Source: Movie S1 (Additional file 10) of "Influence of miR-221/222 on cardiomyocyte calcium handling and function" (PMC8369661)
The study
The authors transfect cultured heart muscle cells (the HL-1 line and cells from newborn mice) with microRNA mimics and measure calcium signals and contraction activity, with and without drugs acting on the heart.

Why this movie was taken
It is the control recording, before drug, of untransfected neonatal heart cells; a companion movie was taken after changing the solution to verapamil, an L-type calcium channel blocker. Cells came from whole hearts of wild-type C57BL/6J mice on postnatal day 0-2. Such cultures contain cardiomyocytes, which can form cell clusters, together with non-muscle cells such as fibroblasts. Single-panel brightfield view, unstained, no fluorescent marker, so contrast and movement are the only signals. Recorded at room temperature for about 54 s (437 frames, so roughly 8 frames per second if played in real time). No clock or scale bar is visible; scale is not given. The dark closed outline in the field is not explained in the paper.

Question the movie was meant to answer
Is there any contraction activity in the untreated culture, and if so where, how often, and does it differ between parts of the field?

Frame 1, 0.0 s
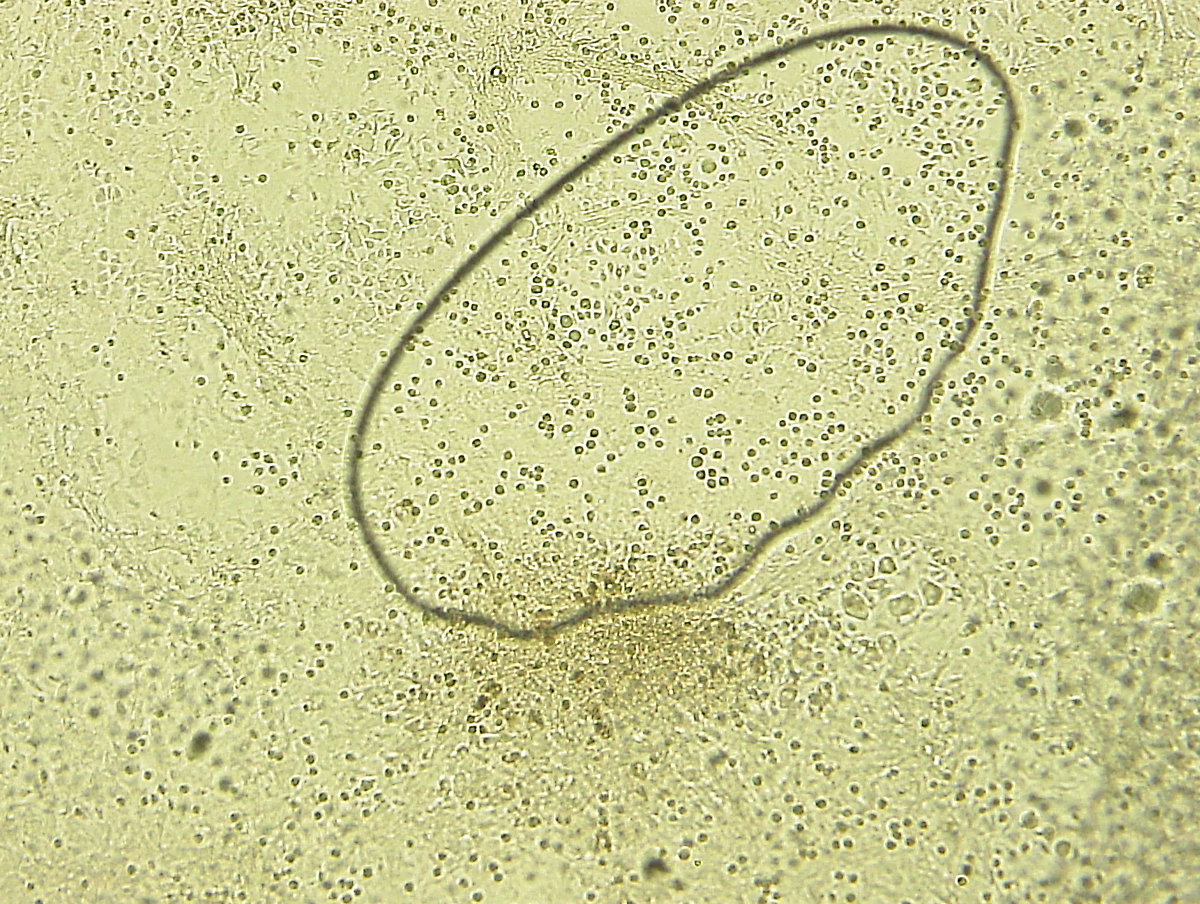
Neonatal mouse heart cells have settled into a mixed culture here, and the question is whether its muscle cells beat on their own before any drug. In neonatal cardiomyocytes generally, spontaneous depolarisation opens L-type calcium channels. The entering calcium triggers further release from the sarcoplasmic reticulum, the myofilaments shorten, and calcium is then pumped back into the store or out of the cell so that they relax. Gap junctions let neighbours fire together, so a cluster can twitch as a unit and tug on the passive cells attached to it. Verapamil, used in the companion movie, blocks the L-type entry step, so this recording sets the baseline.

The cells have formed one dense, granular, multilayered aggregate at the lower edge of the unexplained outline, with spread cells around it. This is the likeliest cardiomyocyte cluster, though without a marker its identity is a guess. Aligned, streaky cells also form a fibrous band that crosses the outline at its far end and a bundle lying outside it. These could be elongated muscle or fibroblasts, and only movement could tell them apart here. The flat, faint cells elsewhere are probably largely fibroblasts. The many small, round, refractile cells scattered over them look poorly spread, and are probably loosely attached or dying cells, or blood cells left from the whole-heart digest.

A single frame cannot separate contracted from relaxed muscle, so beating, its rate and its location remain open.

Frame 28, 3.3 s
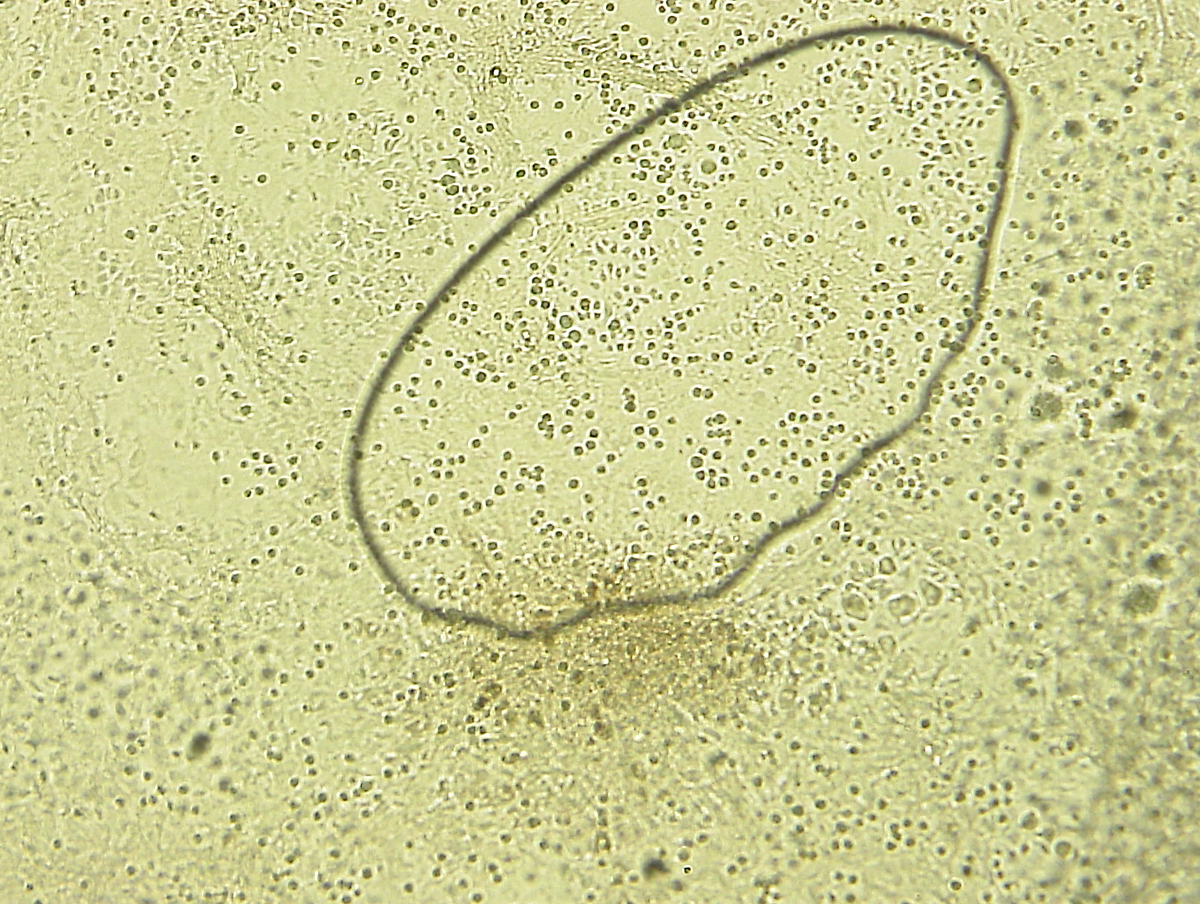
The untreated muscle is already beating, and in more than one place. The dense cluster draws in on itself at 1.1 and 2.6 s and each time is loose again within about 0.4 s, while the outline stays put. The fibrous band crossing the outline at its far end twitches at 0.7 and 1.9 s, and the bundle outside the outline at 0.9, 2.1 and 2.7 s. Each draws toward its own centre, so these strands probably contain cardiomyocytes that shorten by themselves, rather than passive cells tugged by the cluster.

Their different timing suggests several groups, each with its own pacemaker cells or only weakly coupled to the others. In neonatal cardiomyocytes generally, L-type calcium entry and store release would drive each shortening, though neither voltage nor calcium is seen here. The first cluster interval is 1.5 s, about 40 per minute if playback is real-time.

The softening of fine texture at the end reaches cells across the whole field, so it is a loss of focus rather than muscle shortening, and a band twitch near 3.1 s is less certain for that reason. The round cells away from these sites keep their places.

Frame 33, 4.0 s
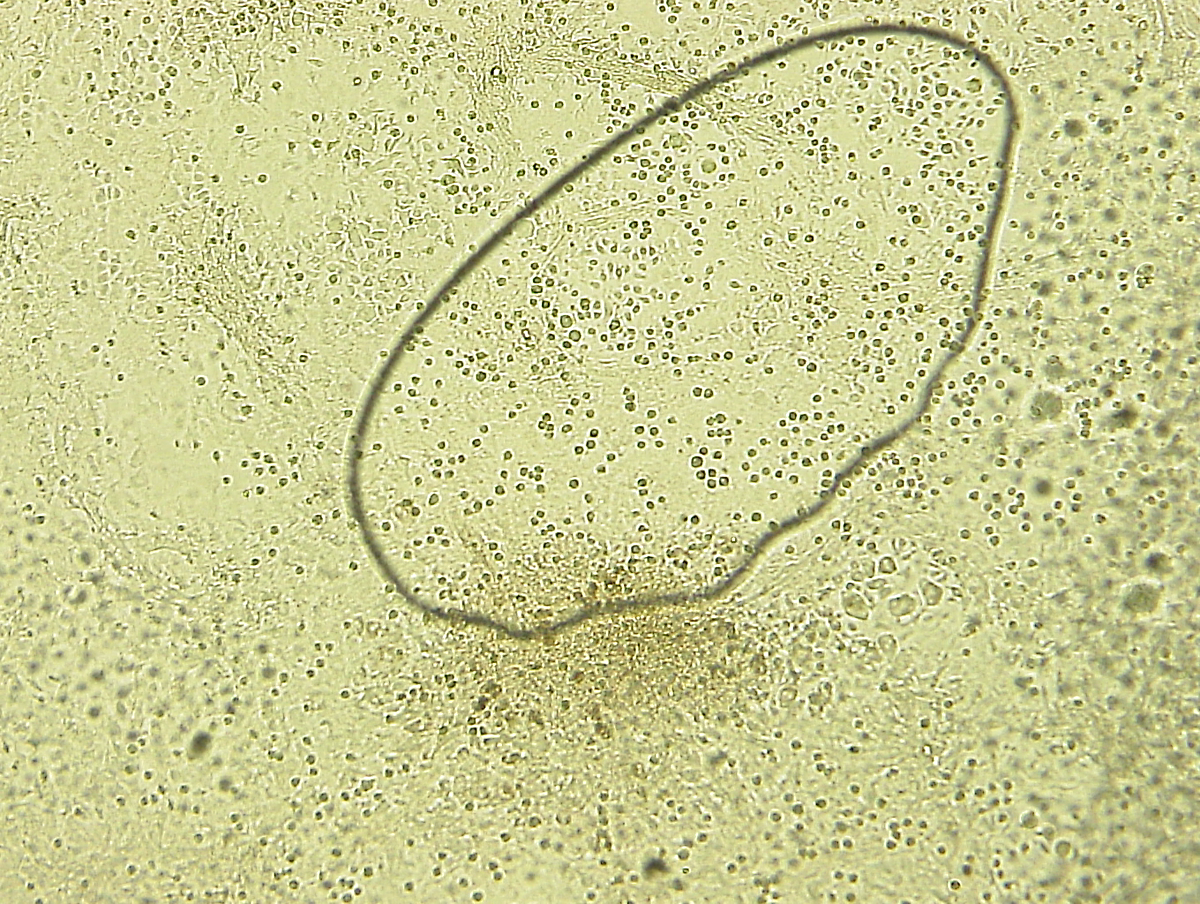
The dense cluster contracts again at about 3.8 s and is already letting go at 4.0 s, while focus across the field is still recovering. The recovery sharpens distant strands and spread cells as well, but it cannot explain the cluster's movement: its flanks shift toward its middle over one frame step, about an eighth of a second, while the outline holds its place.

This beat follows the one at 2.6 s by about 1.2 s, close to the interval before it, so the muscle is probably paced by cells that drift back to threshold in a little over a second. A patch inside the outline, on the side away from the outer bundle, twitches one frame step after the cluster. Excitation may be spreading into it from the cluster, or it may simply fire close in time.

The far band and the outer bundle show no clear twitch of their own in these 0.7 s, although softened detail makes small movements there hard to judge.

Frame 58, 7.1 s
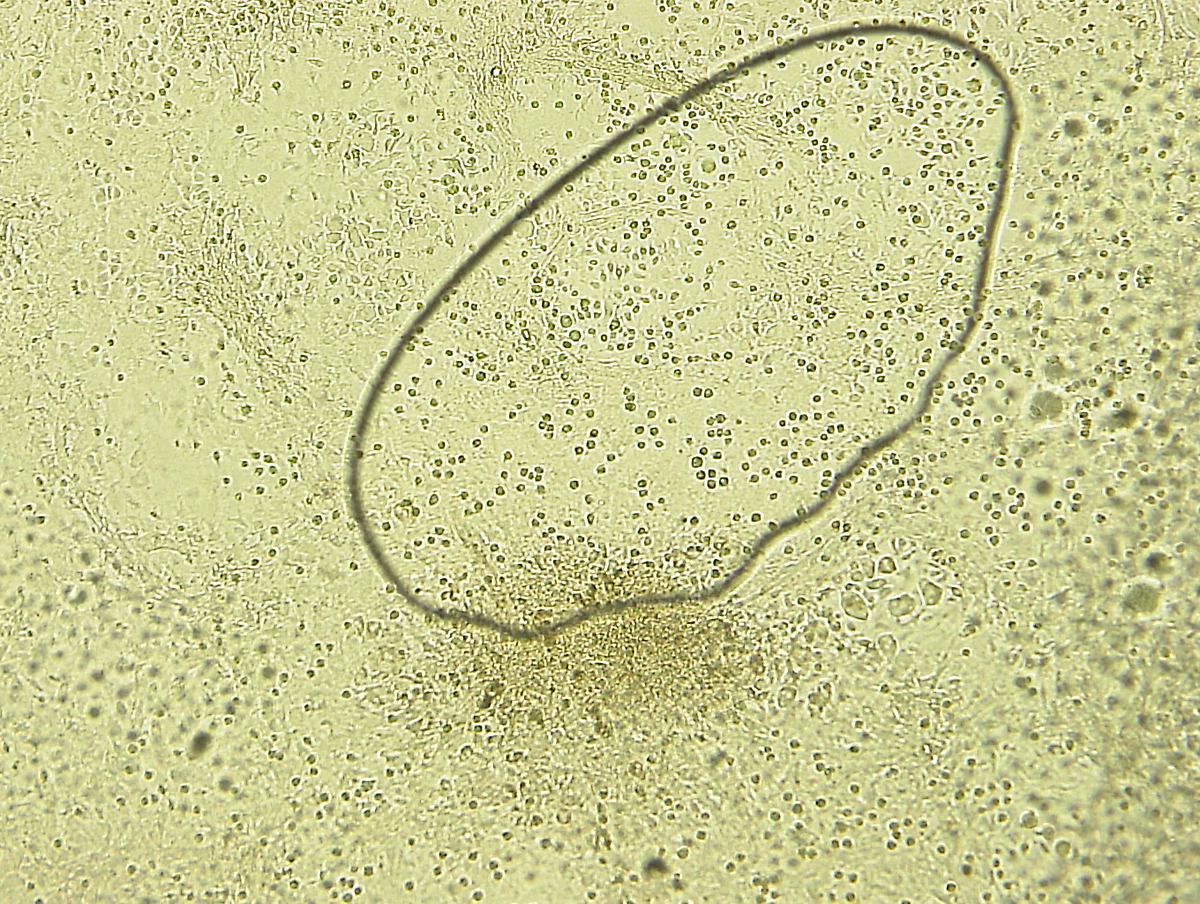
The dense cluster beats three times in this interval, at 4.2, 5.8 and 7.1 s. The beat at 4.2 s comes only about 0.4 s after the previous one, so the tissue can re-excite and re-shorten soon after a twitch. At 7.1 s it is more compact and slightly darker, and round cells on all its flanks have moved toward its centre, by roughly a third of their own width on the sides. The outline and the round cells farther away hold their places, so stage shift or the earlier softening of detail would not explain this converging pull.

The 7.1 s onset took one frame step, about an eighth of a second, which fits a shared action potential spreading through gap junctions, with L-type calcium entry and store release driving the myofilaments, though neither voltage nor calcium is seen here. The darkening probably reflects tissue bunching and thickening as it shortens. This strengthens the guess that the cluster contains cardiomyocytes.

The far band shortens at 4.2, 5.4 and 6.7 s and the outer bundle at 4.1, 5.6, 6.1 and 6.8 s, so both also beat, on timings that mostly differ from the cluster's.

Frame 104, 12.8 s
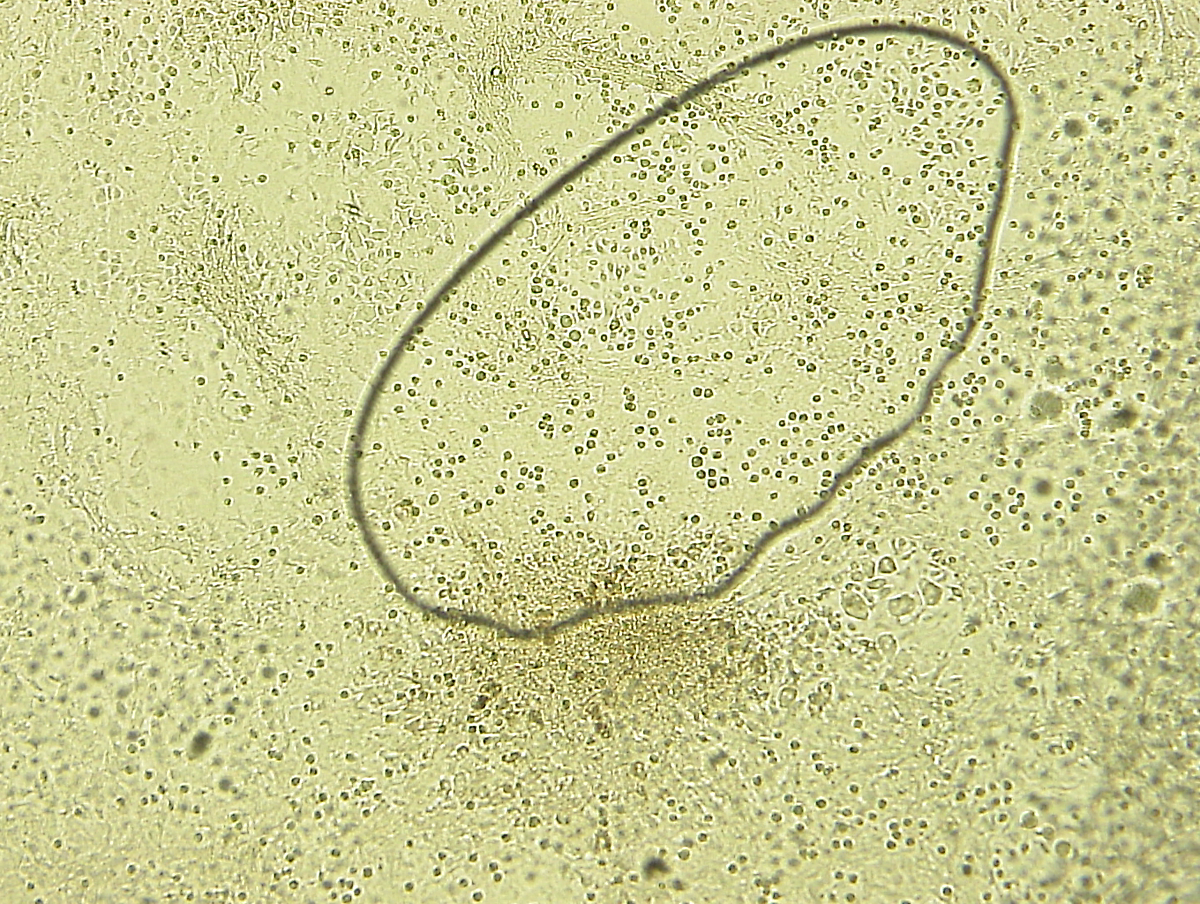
The dense cluster keeps beating, at 8.9, 10.5 and 11.9 s, and is at rest at 12.8 s. Its tissue then looks looser and less dark than at 7.1 s, and the flank cells have moved back outward by less than one cell width, while the outline and isolated round cells keep their places. Each beat is followed by full return, which favours muscle twitches over lasting retraction or detachment of the cluster.

In cardiomyocytes generally, pumping calcium back into the sarcoplasmic reticulum and exporting it through sodium-calcium exchange let the cross-bridges release. Stretched attachments and neighbouring cells then probably pull the cluster back to its resting shape. Cluster intervals here run from 1.4 to 1.9 s, so the rhythm is not strictly even.

The far band is the steadier site. It shortens at 7.8, 9.0, 10.3, 11.4 and 12.6 s, every 1.1 to 1.2 s. The outer bundle twitches with it or within about an eighth of a second of it, which suggests these two are electrically linked, while the cluster follows a slower rhythm of its own.

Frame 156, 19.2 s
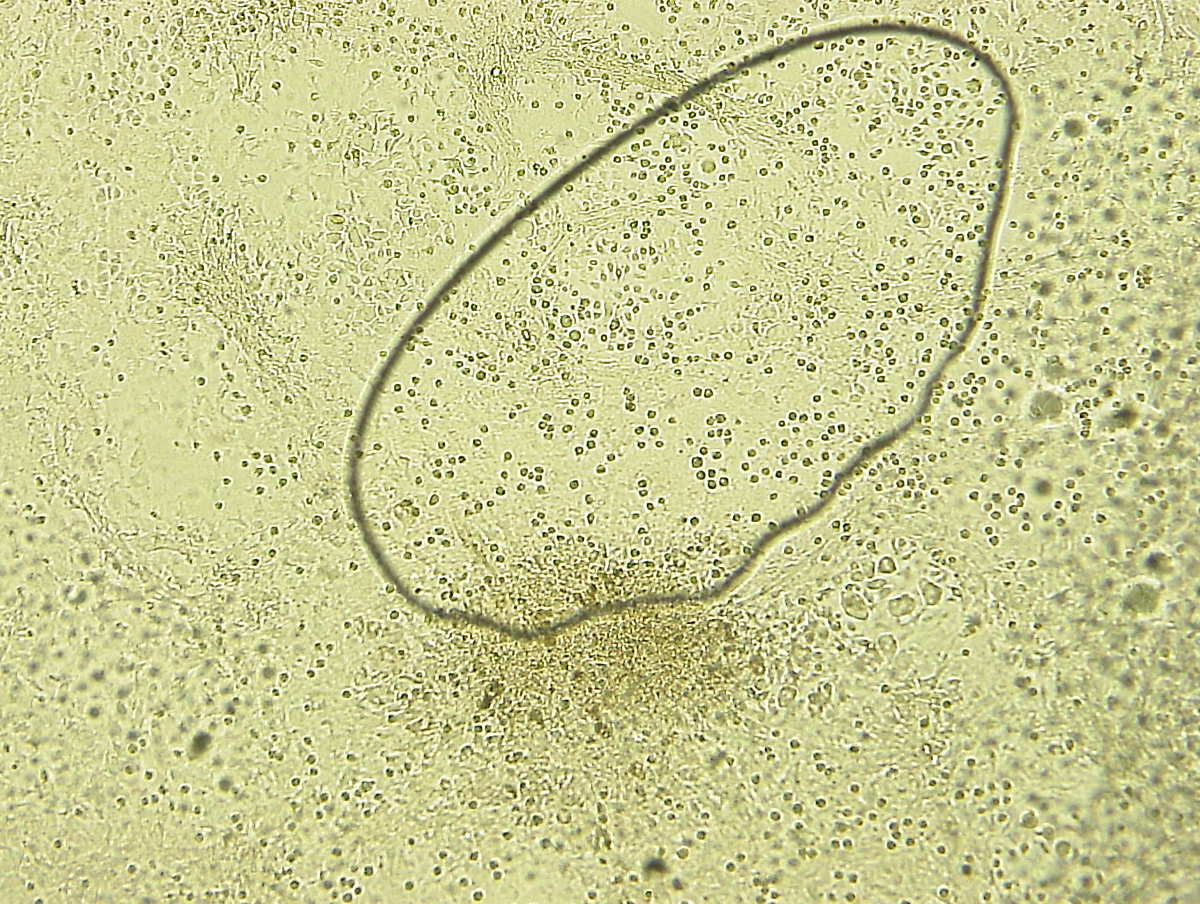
The dense cluster contracts six times in this interval, at 13.0, 14.4, 14.9, 16.3, 17.7 and 19.2 s. Most intervals are 1.4 to 1.5 s, but the beats at 14.4 and 14.9 s form a close pair only 0.5 s apart. In each beat cells on its flanks shift inward and its side margin tightens, while the outline and distant round cells stay put.

The tissue re-extends between the two beats of the pair, so the myofilaments release before being activated again. Repetition without stimulation fits spontaneous pacemaking, probably by cells within the cluster, with L-type calcium entry coupling each depolarisation to shortening, though no electrical or calcium signal is seen. The early second beat could come from a second pacemaker, from excitation circling back, or from an after-depolarisation; the movie does not separate these.

The patch inside the outline twitches with the cluster or within one frame step, but shows no separate twitch for the second beat of the pair, as if it had not recovered or the signal did not reach it. The far band stays regular, every 1.0 to 1.2 s, while the outer bundle speeds up to nine twitches, so the sites are not driven by one common pacemaker.

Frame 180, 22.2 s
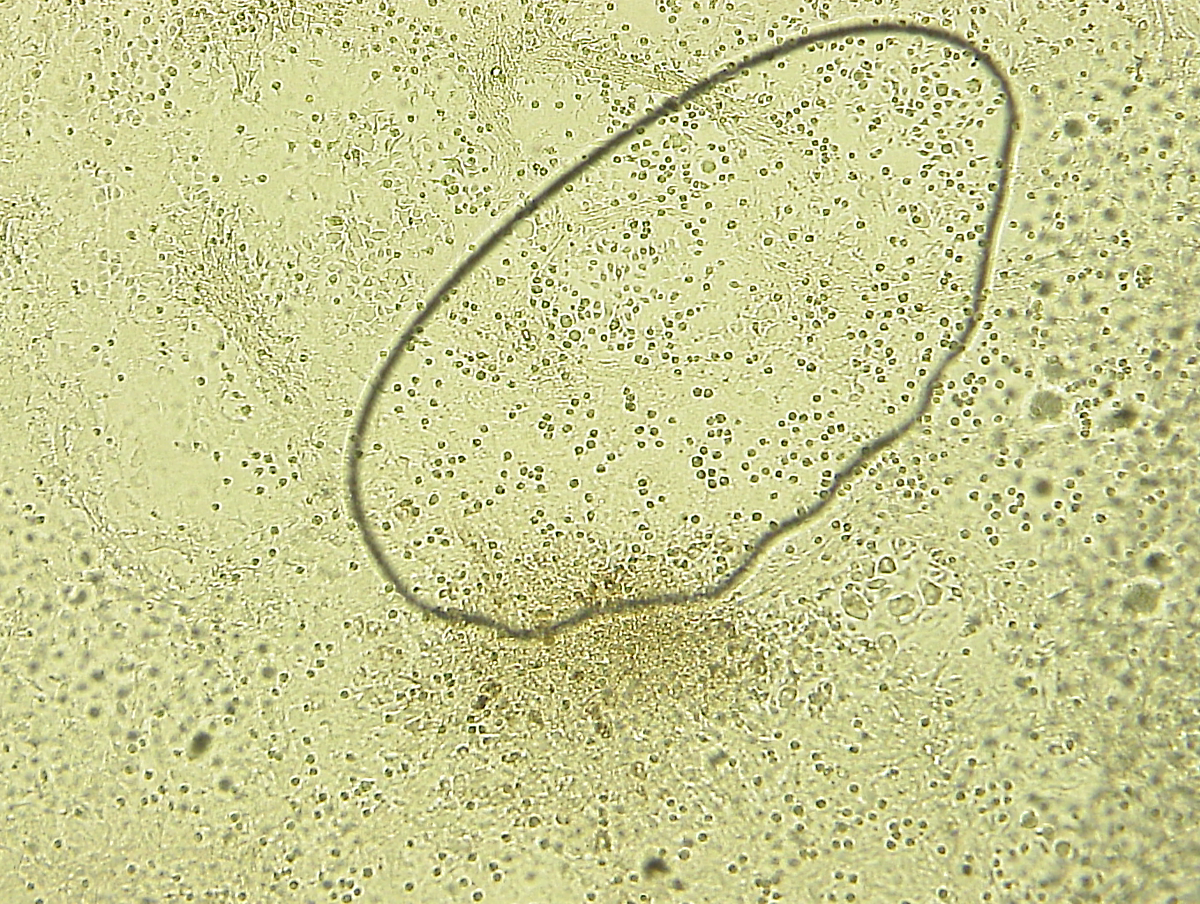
The dense cluster relaxes at once after its contraction at 19.2 s, then beats again at 19.6 and 20.9 s before resting at 22.2 s. The release after 19.2 s is nearly complete one frame step later, about an eighth of a second. The beat at 19.6 s comes only 0.4 s after the previous one, a second close pair, and the outline and surrounding round cells hold their places throughout.

So quick a shortening and return is a phasic twitch, not a sustained contracture. Calcium has probably fallen far enough between the paired beats for cross-bridges to detach, and the L-type channels have recovered enough to trigger another. After the pair the next beat arrives 1.4 s later, about the usual interval, as if the extra beat had reset the pacemaker.

The patch inside the outline twitches once at 19.3 s and once at 20.9 s, again giving one response to the pair. The far band shortens at 19.3, 20.4 and 21.6 s, and the outer bundle at 19.3, 20.7 and 21.8 s. All sites happen to fire close together near 19.3 s, but the cluster is out of step with the band again by 20.4 s.

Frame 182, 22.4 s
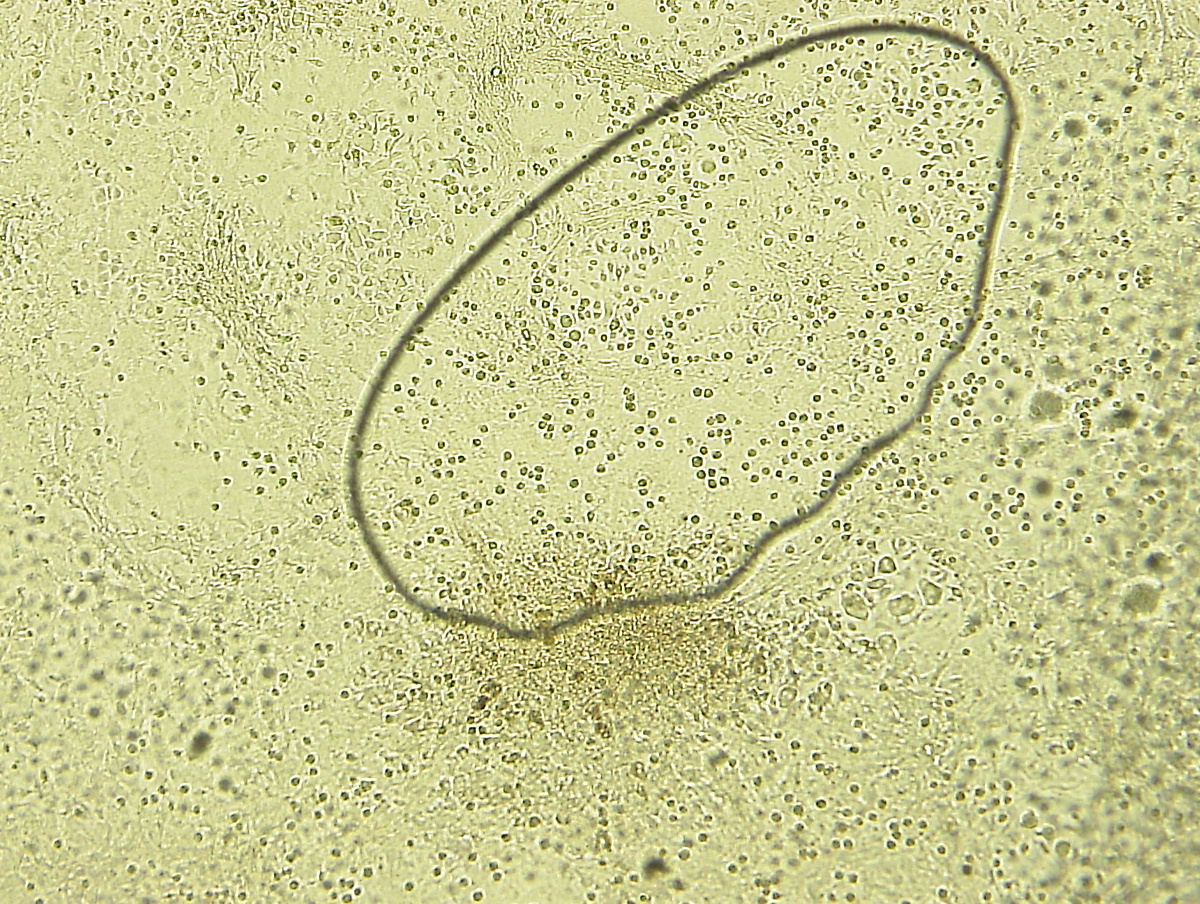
The dense cluster twitches again, and the whole visible movement is very brief. From rest at 22.2 s it draws together by 22.3 s: cells on all its flanks shift inward, by about a third of a round cell's width at the sides, and its margin tightens, while the outline and isolated round cells stay put. By 22.4 s these cells are back near their resting positions. Convergence on the cluster rules out stage movement or a change of image detail.

The myofilaments therefore shorten and largely release within about a quarter of a second if playback is real-time, as expected for a short calcium transient shared by well-coupled cells, with prompt calcium removal. The beat follows the one at 20.9 s by 1.4 s.

At 22.4 s, as the cluster lets go, the outer bundle and the patch inside the outline contract. The bundle shortens along its own length toward its own centre, so this is its own contraction rather than a tug from the cluster. A lag of one frame step could be delayed conduction from the cluster or chance overlap of two rhythms.

